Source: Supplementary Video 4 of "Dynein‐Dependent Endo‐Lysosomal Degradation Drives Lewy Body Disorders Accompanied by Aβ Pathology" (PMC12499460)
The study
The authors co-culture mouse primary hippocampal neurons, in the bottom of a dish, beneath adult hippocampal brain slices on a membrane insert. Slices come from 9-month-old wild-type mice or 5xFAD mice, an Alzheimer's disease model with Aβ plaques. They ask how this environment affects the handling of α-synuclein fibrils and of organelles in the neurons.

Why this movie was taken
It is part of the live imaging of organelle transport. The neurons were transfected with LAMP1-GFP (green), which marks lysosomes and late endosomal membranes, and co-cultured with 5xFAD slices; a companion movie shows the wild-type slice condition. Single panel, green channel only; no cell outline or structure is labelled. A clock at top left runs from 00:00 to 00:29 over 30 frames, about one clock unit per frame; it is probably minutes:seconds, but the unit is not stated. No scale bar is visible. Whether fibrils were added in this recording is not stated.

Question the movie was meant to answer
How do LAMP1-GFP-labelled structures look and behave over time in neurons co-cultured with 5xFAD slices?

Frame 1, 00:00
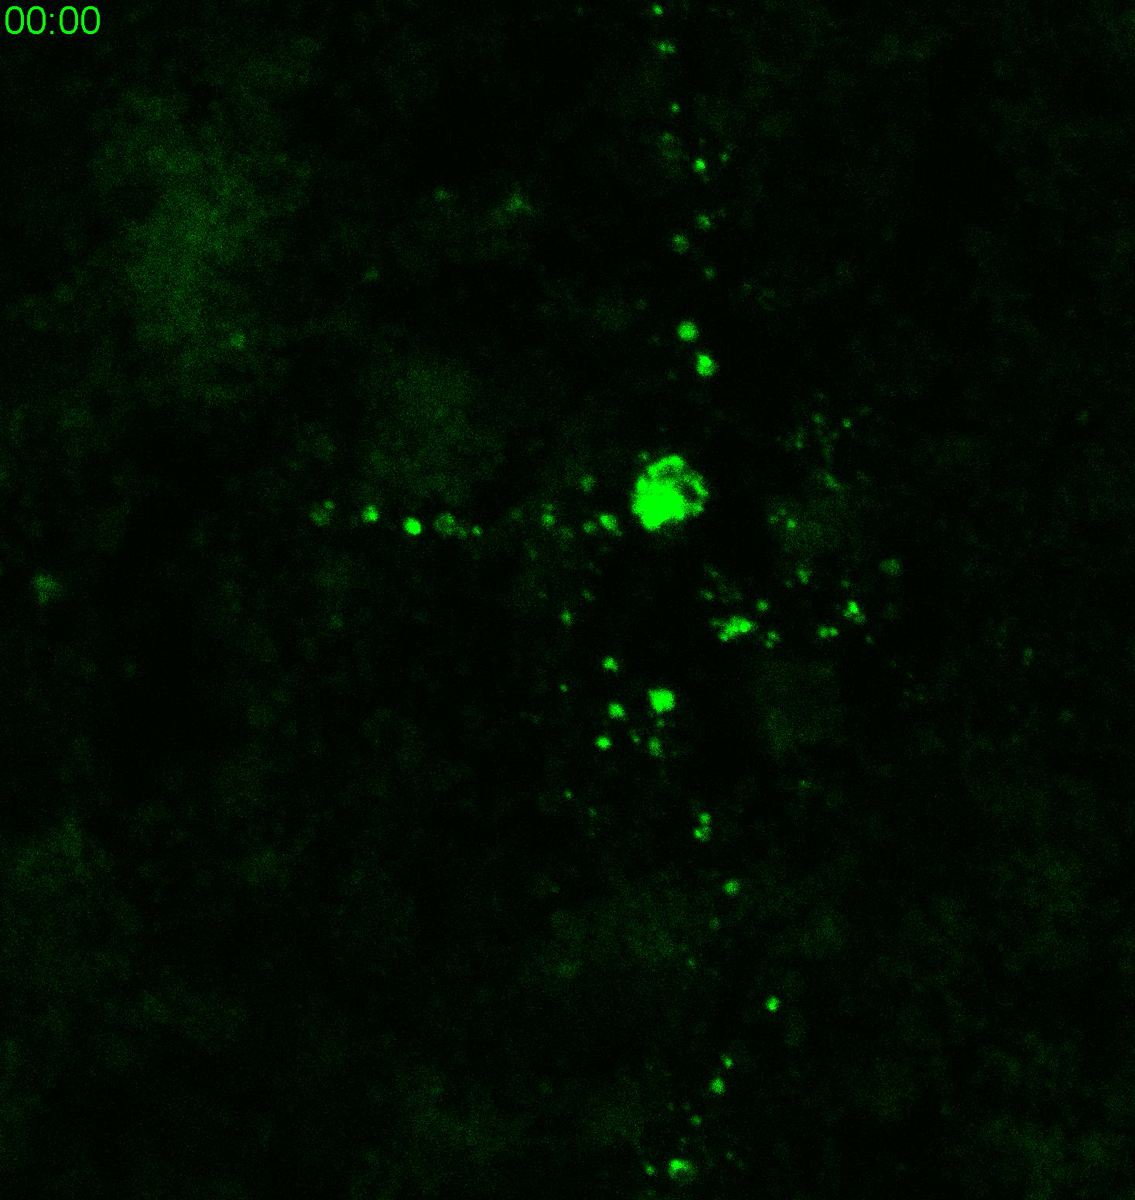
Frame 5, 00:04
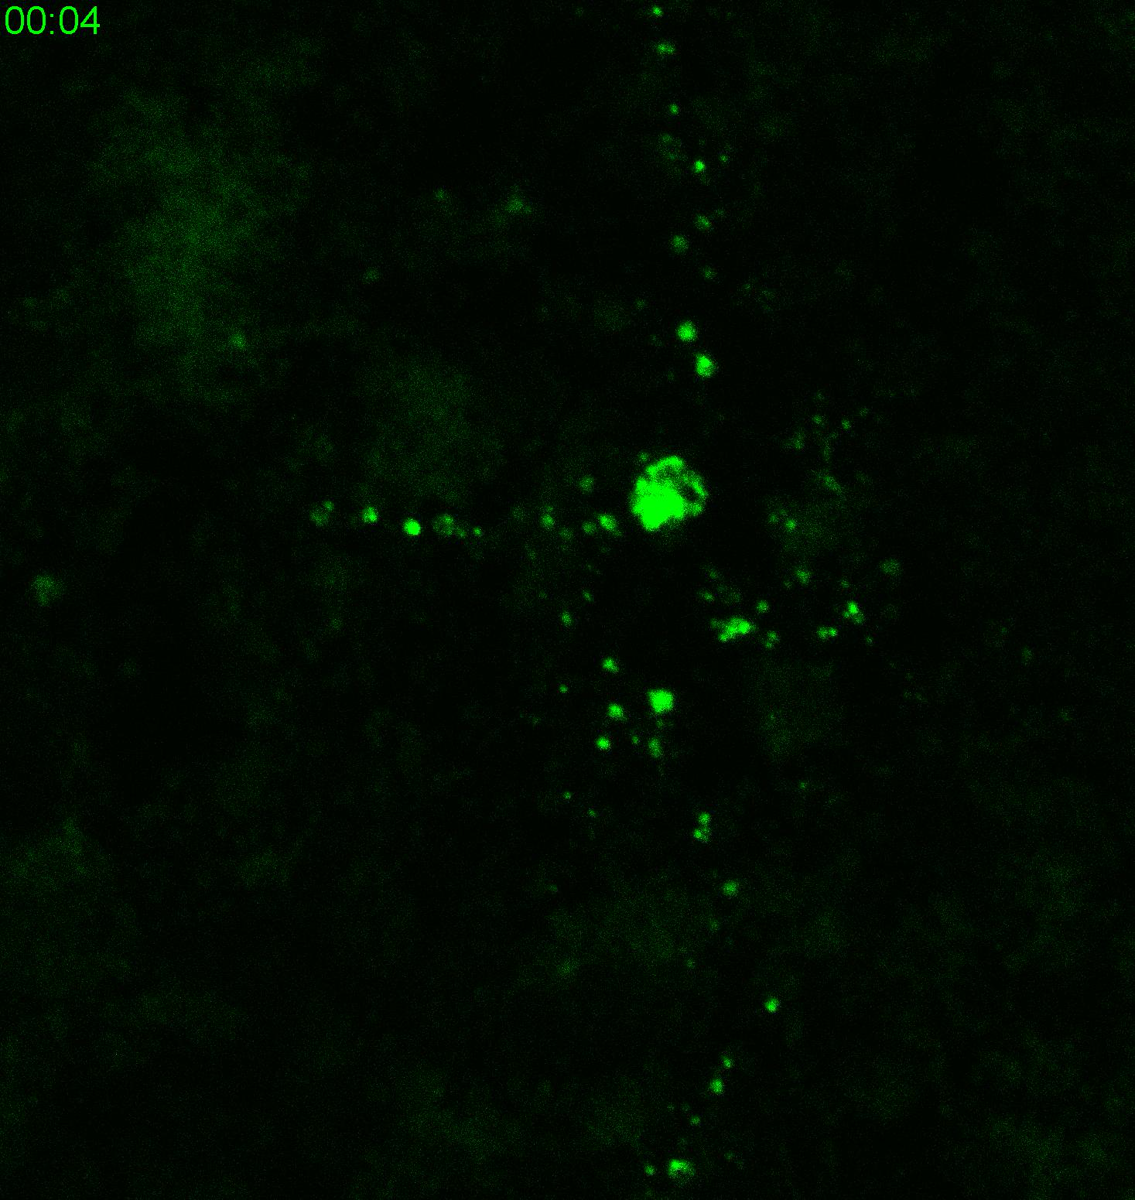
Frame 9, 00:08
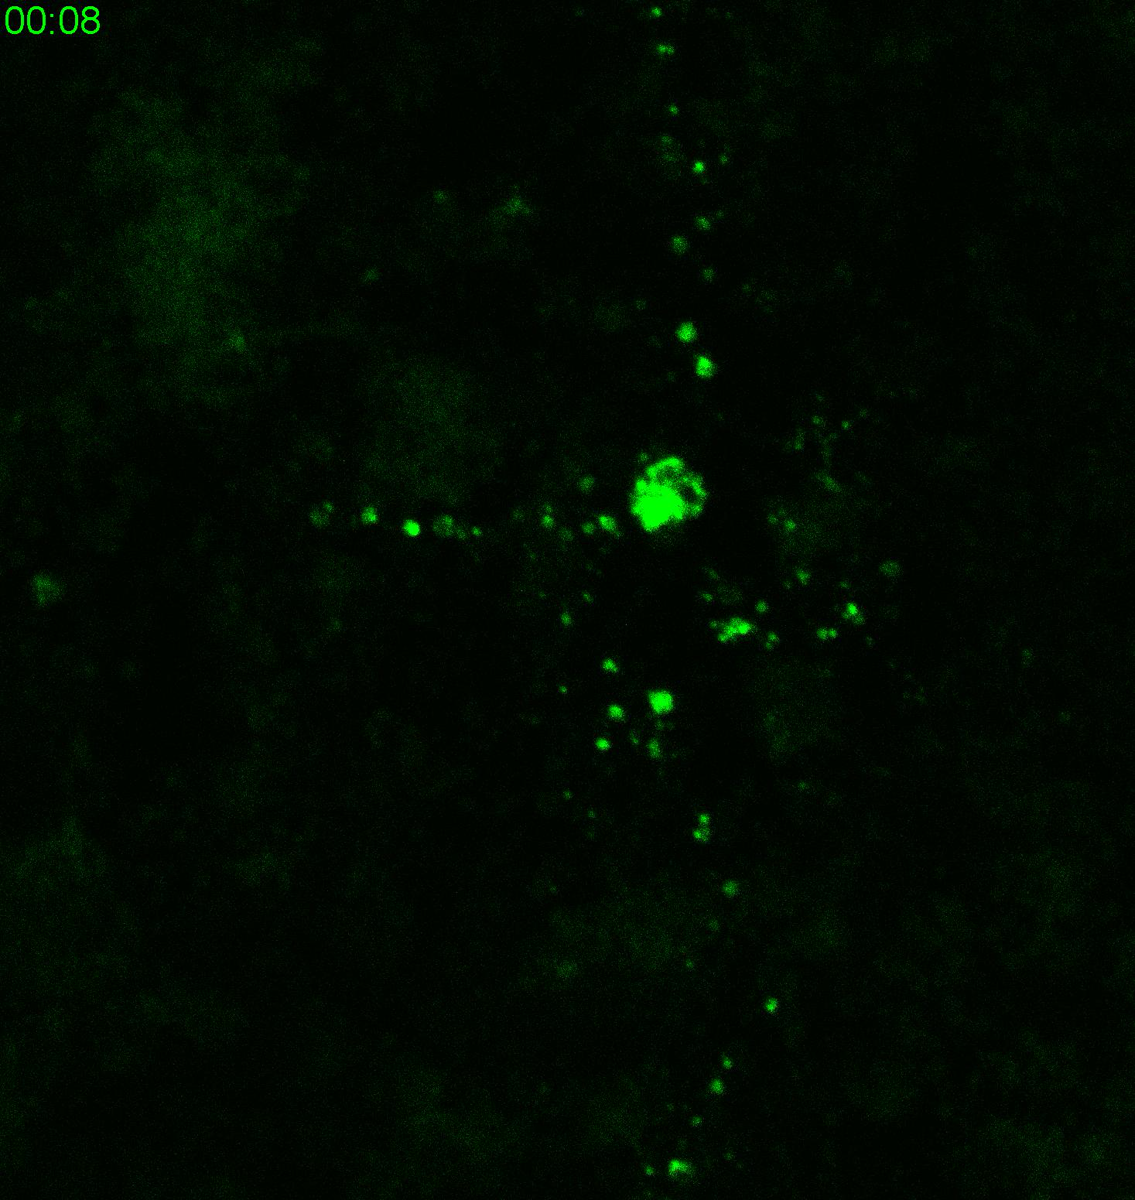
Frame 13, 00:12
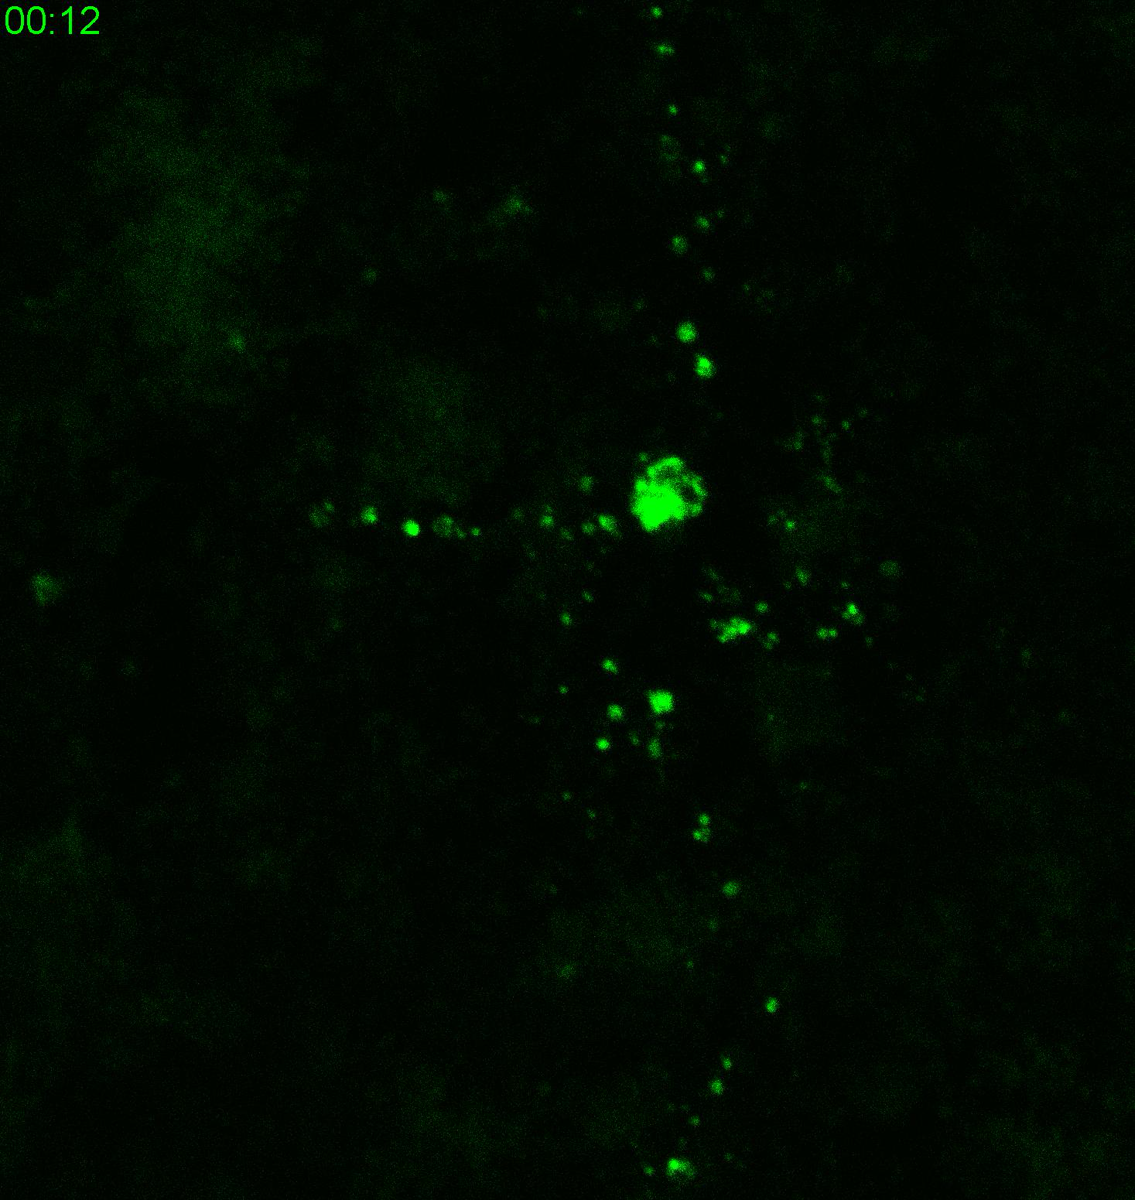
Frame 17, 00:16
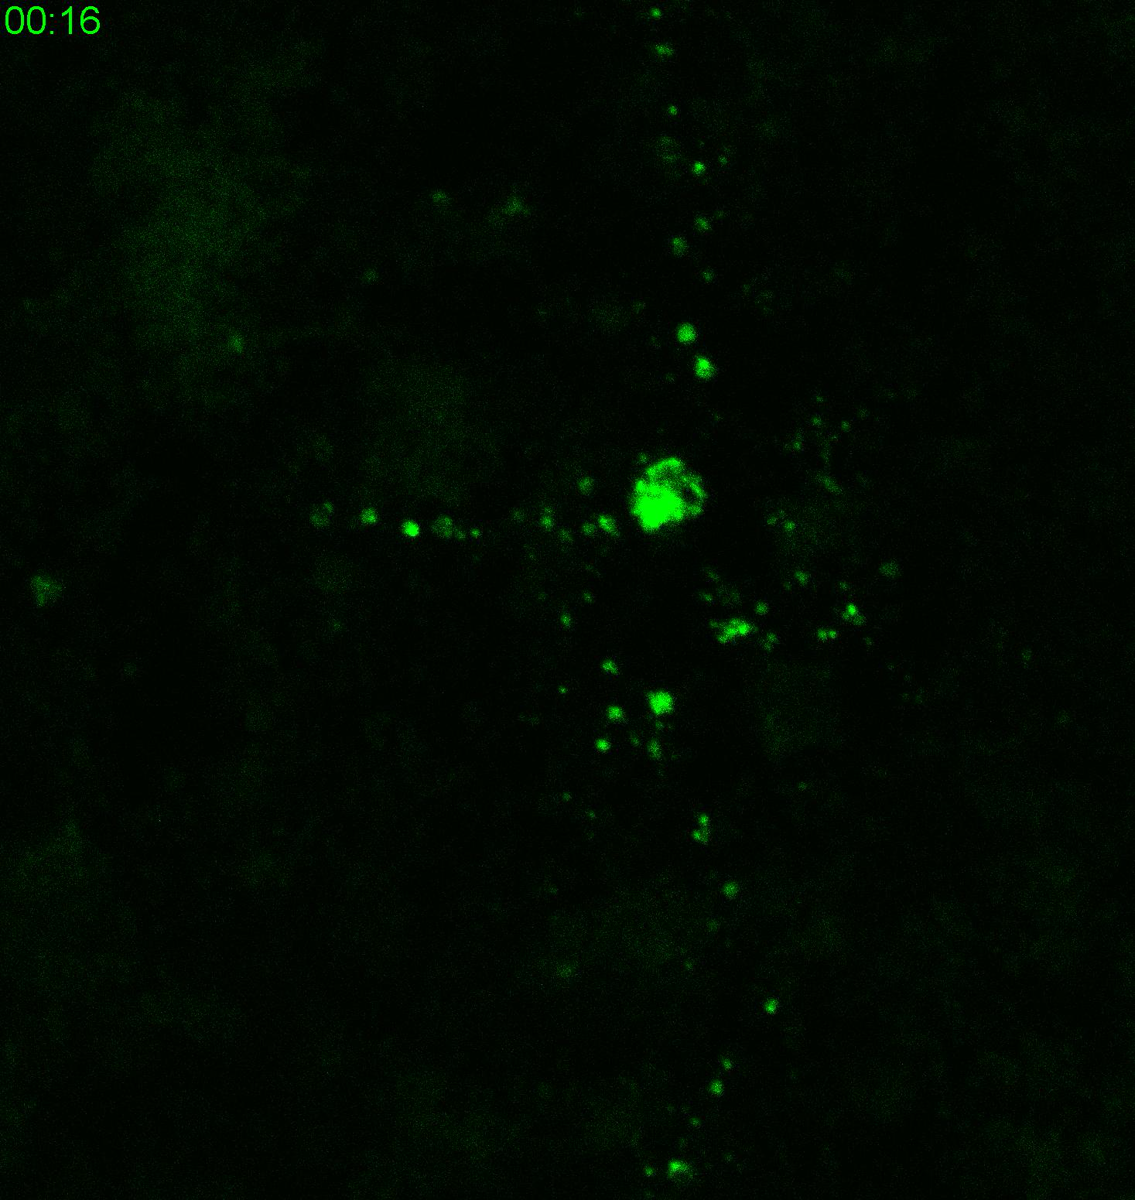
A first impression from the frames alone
LAMP1 organelles are arrested across the whole cell, with no measurable jiggle. Seen: puncta in every neurite and around the soma keep their order, spacing and neighbours for 30 frames. Only a small shift shared by the field remains. Known: neuronal lysosomes usually include moving and resting members, and loosely held organelles still fluctuate. Inference: simultaneous arrest in separate compartments points to a cell-wide cause (lost motor drive or ATP, gelled or crowded cytoplasm, broken microtubules, dying cell) more than to independent docking events. The lack of wander is more unusual than the lack of runs, because motor failure alone should leave some passive motion. It might mean the cytoplasm has solidified, or that the cell is dead.

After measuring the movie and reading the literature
Nearly frozen lysosomes in one neuron, cause unknown
In the one nerve cell filmed beneath Alzheimer-model tissue in this movie, nearly all bright lysosomes make no directed runs for 30 frames and wander only about a pixel, but whether that cell was alive was never tested.

The cause of the stillness cannot be tested here: the movie has one channel, one neuron, no viability dye, no fixed-cell floor and no stated pixel size. What can be tested came out partly for the first reader and partly against.

For: the puncta make no directed runs. In three of three neurite kymographs every line is vertical. Of 107 tracked puncta about seven shift more than 3 px, no more than the tracking errors (about six) in a simulated motionless movie with the same noise, bleaching and drift. Four of the seven lie beside the saturated mass; one isolated blob at the left edge stays unexplained. The same code sees motion where it exists: about 62 of 95 puncta in the wild-type movie, with runs and reversals. Repeated frames are excluded.

Against: some jiggle is measurable. Median net displacement is 0.73 px against 0.22 px in the motionless simulation, and mean-square displacement at 24 frames is 0.67 against 0.20 px2, or 0.43 against 0.19 after correcting field deformation. That equals a walk of about 0.1 px per frame or a little more. The wander is much smaller than in the wild-type cell, but not absent. A few dim blurred spots also change place, four of them beside the mass in frames 8 to 12. Motion inside the saturated mass cannot be judged.

Simultaneous stillness in all paths tracked suggests a cause acting on the whole cell. The plainest is that this neuron was dead or degenerating, which I put at about one half: signal between the beads is weak in two of three paths, and no cell outline shows at high gain. But one path does stand above background, and low expression could give the same look. Dynein failure, energy loss, a set cytoplasm and ordinarily tethered lysosomes remain open. Another 5xFAD recording, Video 6, has organelles above its static floor (about 47 of 87 red puncta), though fading and focus change may add to that and its largest bodies stay put.

The paper already reports impaired lysosome trafficking in 5xFAD conditions and attributes it to dynein. I read the legend of Fig S7, which plots this experiment, but its image could not be opened. In the passages read there is no fluctuation analysis and no check that this neuron was alive. Published Abeta effects on endo/lysosomes are milder (PMC5235353; PMC4989350).

What remains is a caution about one cell: its arrest is stronger than a retrograde motor defect alone would lead one to expect, and its health is unknown. Many cells per slice type with a viability dye would decide.

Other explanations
1. Living neuron with dynein/motor failure from the Abeta environment, the authors' view (about 20%). FOR: dynein gene sets fall in 5xFAD co-culture; Abeta oligomers interfere with dynein and immobilise amphisomes. AGAINST: in hAPP axons retrograde late-endosome motility falls only from 30% to 17% with anterograde unchanged; acute Abeta left about 50% of endo/lysosomes moving. Those are milder, different exposures, so they do not exclude it.
2. Living neuron with ATP loss or gelled cytoplasm (about 8%). FOR: small wander; energy depletion arrests organelles and tracers in yeast. AGAINST: measurable slow wander and some dim transients; no ATP, pH or tracer data; large tethered lysosomes would look the same.
3. Large or tethered lysosomes that are ordinarily still, in a window of about 30 s if the clock is mm:ss (about 14%). FOR: short window; several WT bodies are nearly still. AGAINST: about 62 of 95 WT puncta move over 3 px in the same window, but that is one WT cell, so cell-to-cell spread is unknown.
4. Artefact such as a fixed sample, or a different magnification or interval between movies (about 8%). AGAINST: same frame size and clock, independent noise, a few moving specks. Pixel size and interval are unstated, so this is not excluded; duplicated frames are.

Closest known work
Nearest: PMC12499460 (the source; opened, passages read). Same movie and same main result, impaired lysosome trafficking beneath 5xFAD slices, attributed to dynein. What is left beyond it: the measured size of the residual wander in this one cell. PMC5235353 (opened, passages): Abeta oligomers disrupt dynein-Snapin and immobilise amphisomes in hAPP axons; same theme, but retrograde-selective and partial. PMC4989350 (opened, passages): acute Abeta oligomers slow mitochondria but leave about 50% of endo/lysosomes moving; differs in 2 h exposure. PMC4850707 (opened, passages): organelle and tracer arrest by energy depletion or acid pH in yeast; similar sign, different cell. PMC12857616 (not opened, search abstract only): energy stress arrests neuronal mitochondria via TRAK1. PMC11621854 (opened; no stationary fraction found).

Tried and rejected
Absolute 'no jiggle': rejected, wander exceeds the static floor. Real movers among the >3 px tracks: the rate matches the static simulation (about 7 vs 6 of 107), though the left-edge blob is unexplained. First kymographs were off the neurites and were redone. Whole-image correlation dropped because bleaching and diffuse patches dominate it. First simulation script failed. Video 11 too processed to track. Fig S7 could not be displayed.

